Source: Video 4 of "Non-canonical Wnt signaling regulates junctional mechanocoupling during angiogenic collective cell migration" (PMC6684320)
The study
The authors use scratch-wounded monolayers of human umbilical vein endothelial cells (HUVECs) and mouse retinas to test what the secreted ligand Wnt5a does in coordinating the polarity and migration of endothelial cells.

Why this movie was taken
It is the knockdown condition of a live-imaging comparison with control-siRNA cells. HUVECs were transfected with siRNA against WNT5A and express Cdc42-2G, a FRET biosensor of active Cdc42 (a small GTPase). Gray shows the acceptor (EYFP) signal of the sensor; the blue scale on top shows the ratiometric FRET signal, which reports Cdc42 activity. Photobleaching was not corrected. Single panel, widefield, 63x oil objective. Images were acquired every 1 s for 5 min; the file has only 57 frames, so the real time between file frames is uncertain. No clock or scale bar is visible in the frames supplied.

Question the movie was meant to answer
Where in WNT5A-depleted cells is Cdc42 active, at cell-cell junctions or free edges, and how does this activity change over time?

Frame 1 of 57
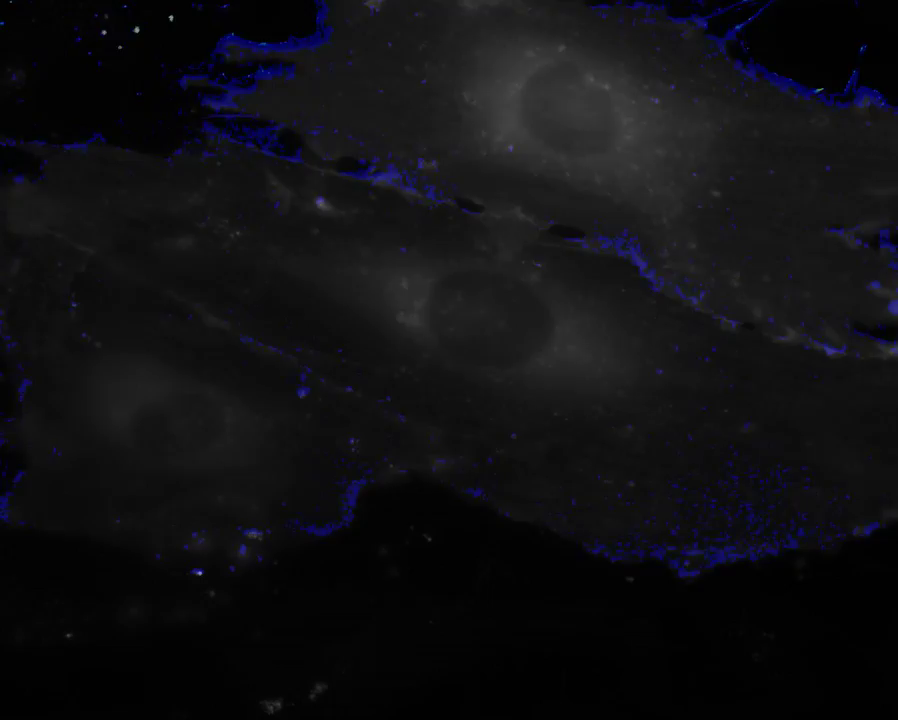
Three HUVECs, and parts of others, lie in a loosely joined sheet with cell-free space on several sides. Endothelial cells migrating together push out actin protrusions at free edges while adherens junctions, built on VE-cadherin and tied to actin, transmit force and direction between neighbours. Cdc42 can serve both sites: in its GTP-bound form it recruits effectors that drive actin assembly and polarity. Wnt5a is a candidate cue for where this switch is turned on, so depleting it tests whether junctional Cdc42 activity depends on the ligand.

At the outset these cells still activate Cdc42, mainly at their margins. High FRET ratio lines the free borders of the upper cell, including its finger-like projections and thin, filopodium- or retraction-fibre-like processes, and forms a band with scattered puncta in the broad free margin of the middle cell. The junction between these two cells has only separate active patches, interrupted by quiet stretches and small gaps where the membranes are apart; the contact with the lower-left cell carries a weaker, dotted row of activity along part of its length. Activity beside gaps may therefore belong to locally free membrane. The sensor is dim in thin margins, so some speckle may be ratio noise. One frame cannot show whether the patches persist, or whether knockdown caused this pattern.

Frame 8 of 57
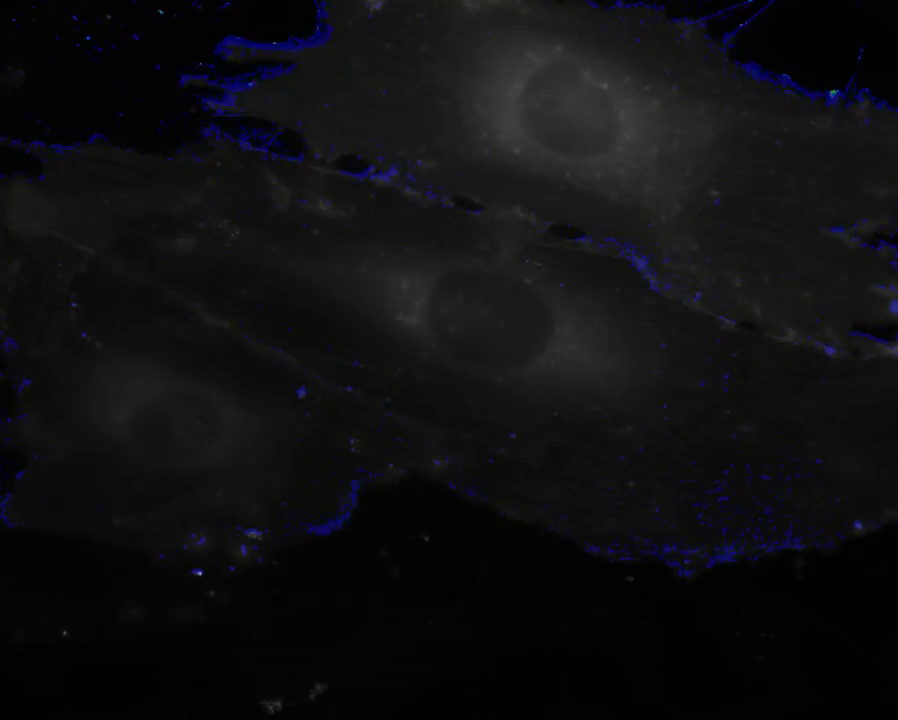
The junction between the upper and middle cells gives way at a new place while its Cdc42 activity weakens. At about frame 6 a small hole appears in a previously closed stretch, just beside the opening at the far end of this junction, and it deepens through frame 8. A gap arising within a few frames in intact membrane suggests local adhesion yielding to tension between the cells, although neither adhesion nor force is imaged. Its rim shows almost no activity.

Elsewhere along this contact, the patch beside the leftmost gaps thins and breaks up, and the patch at the bend narrows but holds its place. The dotted row on the lower-left contact also fades. The older gaps persist, so the cells are not resealing the junction.

The upper cell keeps its active rim and fully lined finger-like projections, although these borders barely move. Active Cdc42 is therefore not producing visible net advance here; it may be sustaining local actin turnover or membrane ruffling. The middle cell's free margin also loses some signal, so part of the decline may be uncorrected bleaching rather than Cdc42 inactivation. Puncta behind that margin change position between frames, fitting brief activation or ratio noise; the rim itself is the more reliable activity.

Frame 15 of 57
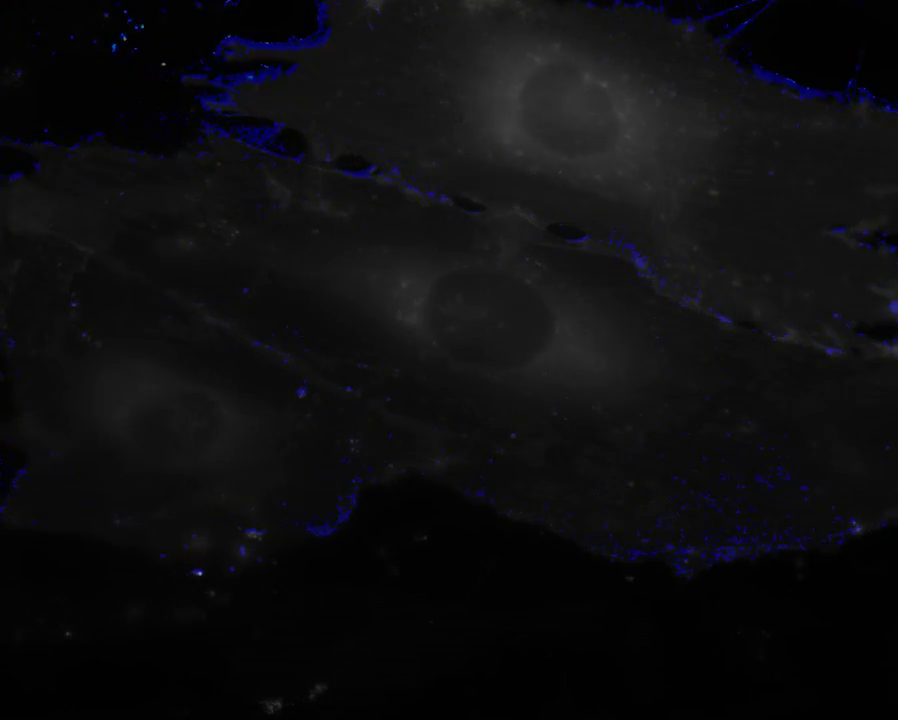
The WNT5A-depleted cells keep Cdc42 active mainly where membrane is free, but the activity there fluctuates rather than steadily building. Around the far-left opening at the middle cell's end, signal recovers by about frames 12 to 14 after dipping at frames 7 to 9, roughly regaining its level at the outset. In the leftmost gap beside the upper cell's fingers, speckle fills the space between membrane strands and varies from frame to frame without exceeding its earlier extent. Very thin membrane may lie there, but it is prone to ratio noise, so this is not good evidence of protrusion.

The hole that opened near the far end of the upper-middle junction enlarges, roughly doubling since frame 8, so local detachment continues. Its rim flickers at frames 10, 11 and 13 but is quiet by frame 15; a free border alone does not guarantee sustained activity. The patch at the bend thins again. The lower-left contact regains a row of faint spots from about frame 11, so that junction is weakly and intermittently active rather than simply losing activity. The middle cell's free margin largely retains its active band over this interval. No border clearly advances.

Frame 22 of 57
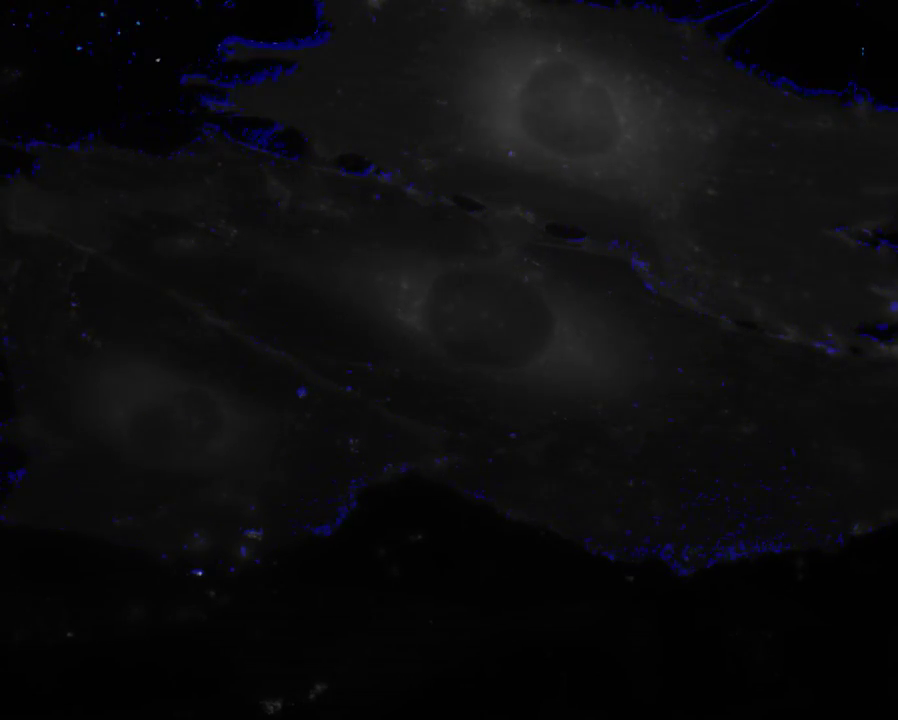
The WNT5A-depleted cells now lose Cdc42 activity along their junctions faster than at membrane facing open space. Along the upper-middle contact, the patch at the bend shrinks to a short cluster after about frame 19, losing around half its extent from frame 15. The dots beyond it and those between the leftmost gaps become sparse. The lower-left contact keeps its row of spots until about frame 20 and is then almost silent. By contrast, the upper cell's fingers stay lined and its far rim, though narrower, remains nearly continuous. The border of the larger opening at the far end of the upper-middle junction brightens only briefly around frames 17 to 19, to about its starting level, and then slips back. Cdc42 activators may remain engaged at some free membrane but be poorly held at contacts, though only a control can tie this to Wnt5a.

The middle cell keeps its marginal band while the puncta behind it thin out. The sensor is dimmer overall, so bleaching may be pushing weak ratios below the display threshold. The newly opened hole keeps enlarging with a mostly quiet rim, so its membrane has become free without lasting Cdc42 activation. Gaps stay open and no edge clearly advances.

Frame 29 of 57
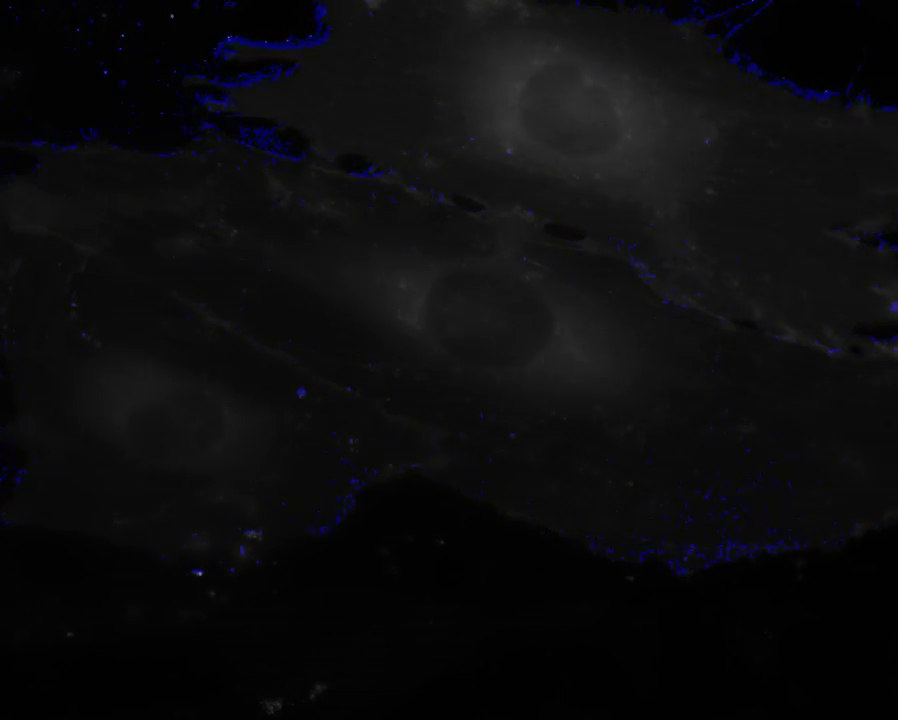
The WNT5A-depleted cells keep Cdc42 active along the upper cell's free rim and projections and the middle cell's broad margin, while junctional activation comes in bursts that do not last. At the bend in the upper-middle contact, activity rebounds at frames 24 to 25 and then breaks into scattered dots. The lower-left contact also flickers back, most strongly at frame 26, and is nearly silent by frame 29. Two contacts reviving briefly suggest that Cdc42 can still be switched on there but is weakly maintained, perhaps because activators are poorly retained.

Loss is not confined to contacts, however. The lower-left cell's free margin becomes more broken and begins to draw back slightly where it faces the notch beside the middle cell. The border of the opening at the far end of the upper-middle junction loses signal again, while the hole beside it enlarges further with an almost unlit rim. Bleaching could produce part of the decline by pushing dim regions below threshold.

In the leftmost gap, the thin strand that bridges it becomes hard to distinguish and fine speckle remains, which fits ratio noise in very thin membrane better than organised protrusion. Gaps remain open and no border advances.

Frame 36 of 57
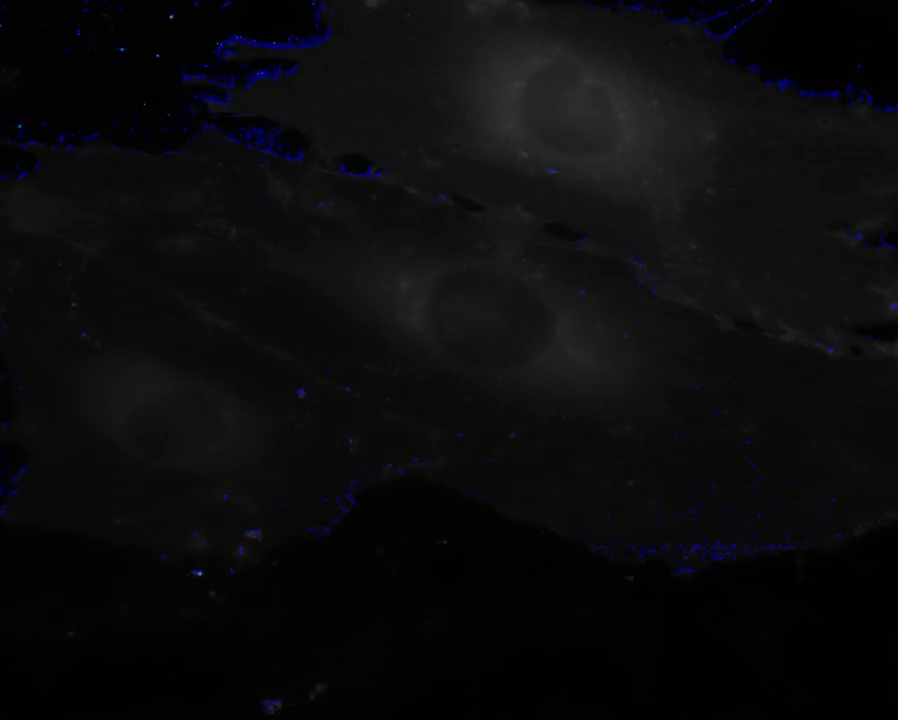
The WNT5A-depleted cells retain little Cdc42 activity along closed contacts, and membrane bordering openings now behaves unevenly. At the bend in the upper-middle junction, the remaining dots thin to a few. The lower-left contact shows a faint row again around frame 31, then only isolated spots, so its activation recurs briefly without being sustained. Signal rises around the far-left opening at frames 34 to 36 after a lull, but stays below its level at the outset, and the small gap just beyond the upper cell's fingers holds a roughly steady active rim. By contrast, the opening at the far end of the upper-middle junction loses much of its lining, and the hole beside it stays almost unlit. Being free of a neighbour is therefore not enough to keep Cdc42 active; activators may persist only at some borders, or the dimmest rims may have fallen below the display threshold.

The brief rise lies in dim membrane, and similar specks appear over cell-free space, so ratio noise could contribute. The upper cell's far rim narrows and the middle cell's active band contracts toward its edge. No border clearly advances, and the lower-left cell's margin remains slightly drawn back at the notch. Gaps stay open, so persistent free-edge activity still brings no visible migration or junction repair.

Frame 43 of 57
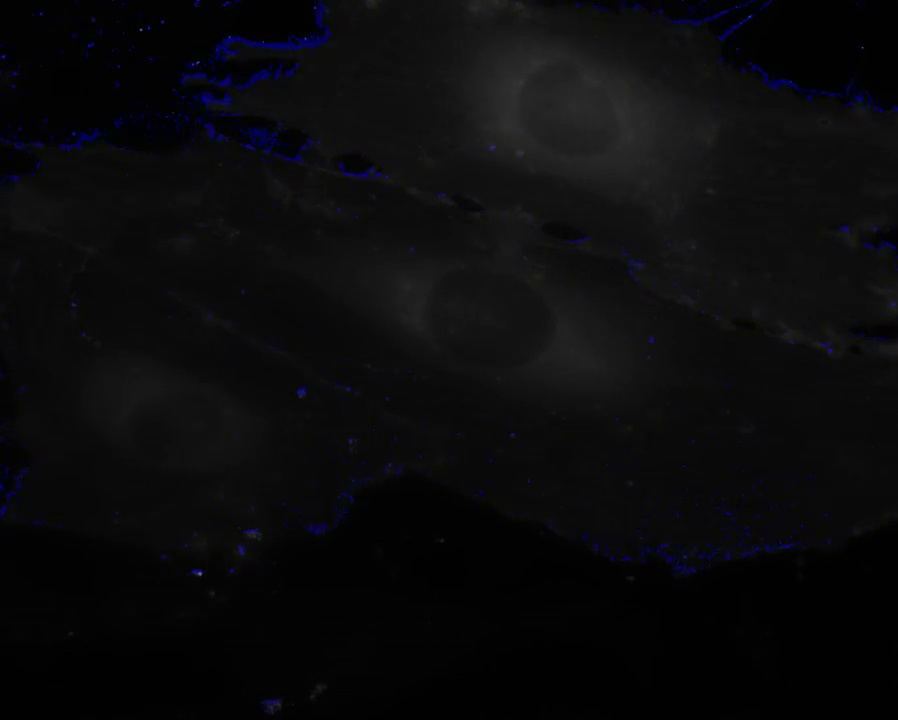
The WNT5A-depleted cells widen one of the breaks in their upper-middle junction while the closed contact beside it shows only flickers of Cdc42 activity. The elongated gap just before the bend, nearly constant until about frame 37, enlarges by roughly a fifth to a quarter by frame 43. Tension pulling the two cells apart, or weakening adhesion, could open it further; neither is imaged. Dots at the bend increase briefly around frames 37 to 38 and again near frame 42, but do not re-form a patch, and the lower-left contact flickers similarly. Junctional Cdc42 can still be activated, but not for long enough to accompany repair.

The upper cell's fingers remain fully lined and its oblique far-side processes stay active, whereas the tip of the upright process there has lost most of its signal. Signal around the far-left opening dips at frame 37 and is back by frame 43. The middle cell's upper free border shows a broken, fluctuating line no more complete than earlier in the movie. Specks over the adjoining cell-free space remain variable, so rising noise as the sensor bleaches makes small gains there unreliable. No border advances.

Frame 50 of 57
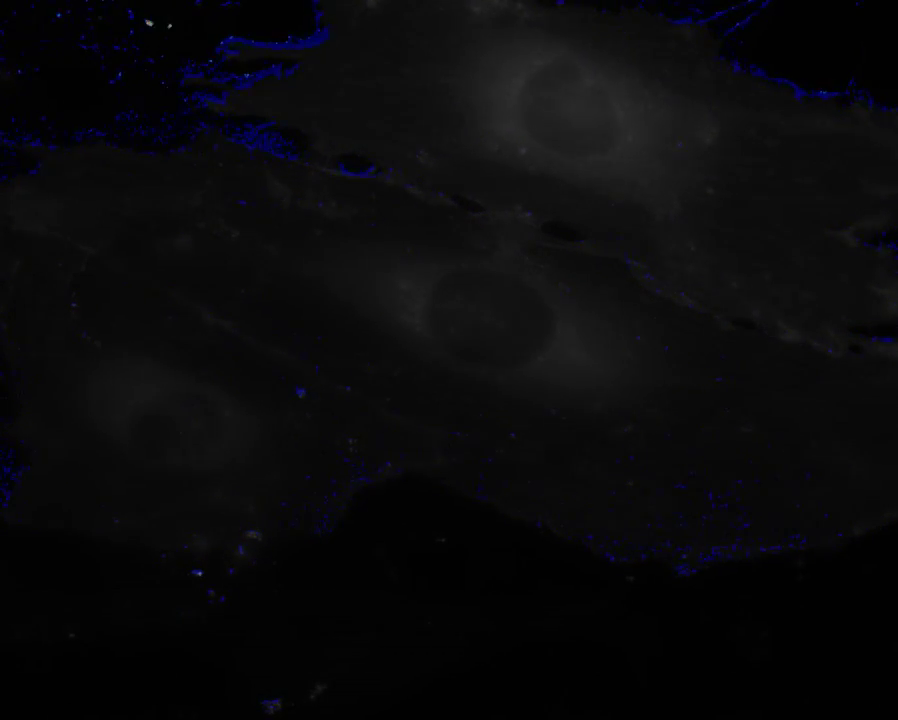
The WNT5A-depleted cells hold their most reliable Cdc42 activity on the upper cell's fingers and on the free rim and oblique thin processes of its far side. Activators there probably keep renewing GTP-bound Cdc42 at membrane facing open space. The closed contacts remain nearly inactive: the bend in the upper-middle junction shows only a sparse row of weak dots, the spots farther along it have faded, and the lower-left contact flickers without building. The widened gap before the bend keeps its new size, so the junction is not being resealed.

Other free edges are less secure. The middle cell's broad margin stays a thin, broken band with scattered puncta, and the lower-left cell's border breaks up further. The middle cell's upper free border still carries a discontinuous line, but specks over the adjoining cell-free space become much more numerous around frames 47 to 50 and make it hard to follow. Similar speckle fills the leftmost gap, including the part that was clear earlier, so ratio noise in the bleaching sensor is more likely there than new activation. Gaps stay open and no border clearly advances.

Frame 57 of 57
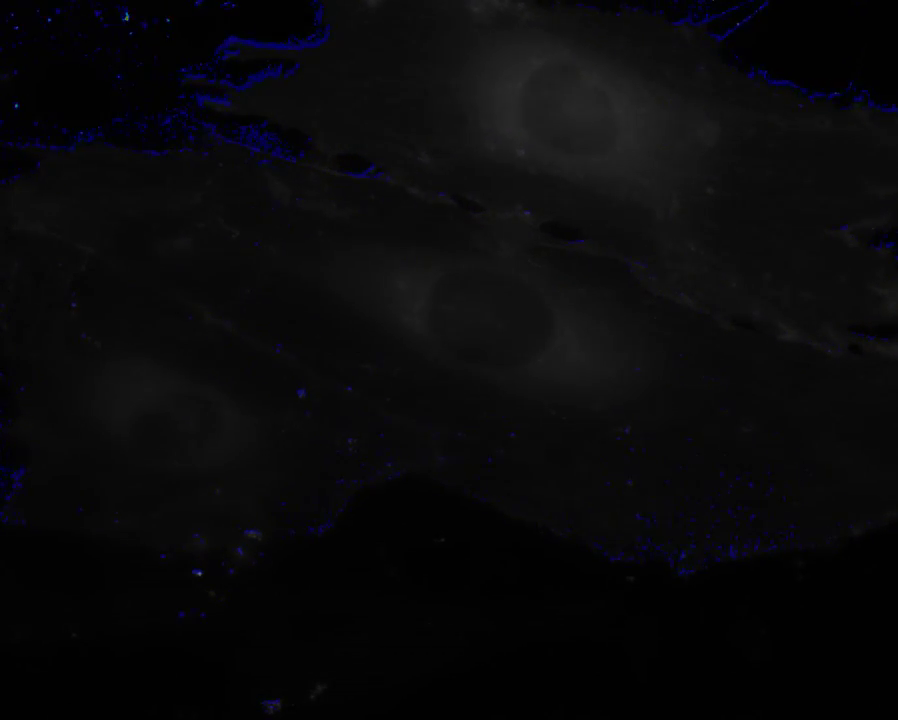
By the end, the WNT5A-depleted cells have almost no active Cdc42 along closed contacts but keep it at selected free edges. The upper cell's fingers stay continuously lined, and its oblique far-side processes remain active, although the adjoining rim is thinner and gapped and the upright process has lost the signal along its shaft. At the bend in the upper-middle junction only one or two weak dots remain. Of the openings along this junction, the small gap beyond the fingers still has an active rim, while those farther along, including the hole that opened at frame 6, are nearly unlit. Some free membrane probably still recruits Cdc42 activators, whereas contacts fail to sustain them.

Free-edge activity also varies: the middle cell's broad margin is reduced mostly to a thin broken line and scattered puncta. Its upper free border looks more continuous in the last frame, but this is a single-frame change amid dense speckle over cell-free space, so ratio noise is a strong alternative.

Gaps remain open, and the hole that opened at frame 6 is now at its widest. No border clearly advances, and the lower-left cell's margin has drawn back slightly. The pattern fits Wnt5a supporting junctional Cdc42 activity, but bleaching contributes to the decline, and one knockdown movie cannot establish that dependence.

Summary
Cdc42 cycles between GDP- and GTP-bound states. Activators loading GTP at a membrane site let it recruit effectors that drive actin assembly and polarity, at protrusions or at VE-cadherin junctions. In these WNT5A-depleted HUVECs, Cdc42 starts active at free borders and in separate junctional patches (frame 1). The upper-middle junction then loses activity unevenly: its patch beside the leftmost gaps breaks up by frames 8–15, and the patch at the bend shrinks, rebounds at frames 24–25, becomes dots by frame 29 and one or two weak spots by frame 57. The lower-left contact carries a dotted row at first, then only flickers. The same upper-middle junction also breaks further: a new hole opens at about frame 6 and keeps enlarging, and the gap before the bend widens by about a quarter around frames 37–43. The upper cell's fingers stay lined throughout, whereas its far rim thins and becomes gapped, the middle cell's broad margin loosens into puncta and the lower-left cell's free edge fragments and draws back slightly. No border clearly advances. The sensor dims by about 40%, so bleaching probably contributes to the losses. If the file spans the full 5 min, each frame step is about 5 s, but this is uncertain.

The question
The movie answers this partly. Active Cdc42 is found mainly at free edges, most reliably on the upper cell's fingers in every frame. From the first to the last frame, the active area falls to a few per cent at the bend and at the patch beside the leftmost gaps, and to roughly a seventh along the lower-left contact. It keeps about two thirds on the oblique processes, about 40% on the far rim and about a third on the middle cell's margin. Free-edge activity thus persists selectively, and several gap rims are nearly unlit, so a free border is not sufficient. Near-threshold regions disappear first as a sensor bleaches, and ratios at thin cell edges are prone to noise artefacts [PMC8418531], so these figures are not rates of Cdc42 inactivation.

The control movie displayed the same way (Video 3) limits the inference. There, activity is concentrated in one bright cell behind the free edge, across its body and borders, and only patchily at the free edge; this fits Cdc42 being active behind the front when Wnt5a is present. But the active area there also falls, to less than a third of its peak, as the sensor loses about half its brightness. The decline over time is therefore not specific to knockdown. Location is the more useful comparison, although one very bright control cell against dimmer knockdown cells cannot establish it alone.

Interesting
1. The upper cell's fingers keep Cdc42 active without clearly advancing. Active Cdc42 may support actin turnover balanced by retraction, or adhesion may be limiting. I am confident of the mismatch over this short movie, but not of the cause. Imaging the sensor with F-actin and paxillin for longer, then inhibiting Arp2/3 or formins, would test this.

2. The upper-middle junction opens a new hole and widens an older gap while its Cdc42 activity fades, and the new hole's rim stays almost unlit. Junctions under unbalanced actomyosin pull remodel in other HUVEC work [PMC4947187], so weak junctional Cdc42 could leave adhesion less able to resist tension; or the hole may be ordinary turnover. I am confident of the hole, less so of its link to Cdc42. VE-cadherin co-imaging, traction measurements, an inactive sensor mutant and local optogenetic Cdc42 activation would help.

3. The middle cell's broad margin carries puncta well behind its edge, while the upper cell's fingers carry continuous lines. Puncta could mark ruffles, adhesions or vesicles, or be ratio noise; my confidence is low. Inactive-sensor controls, TIRF imaging and adhesion or endosome markers could separate these.

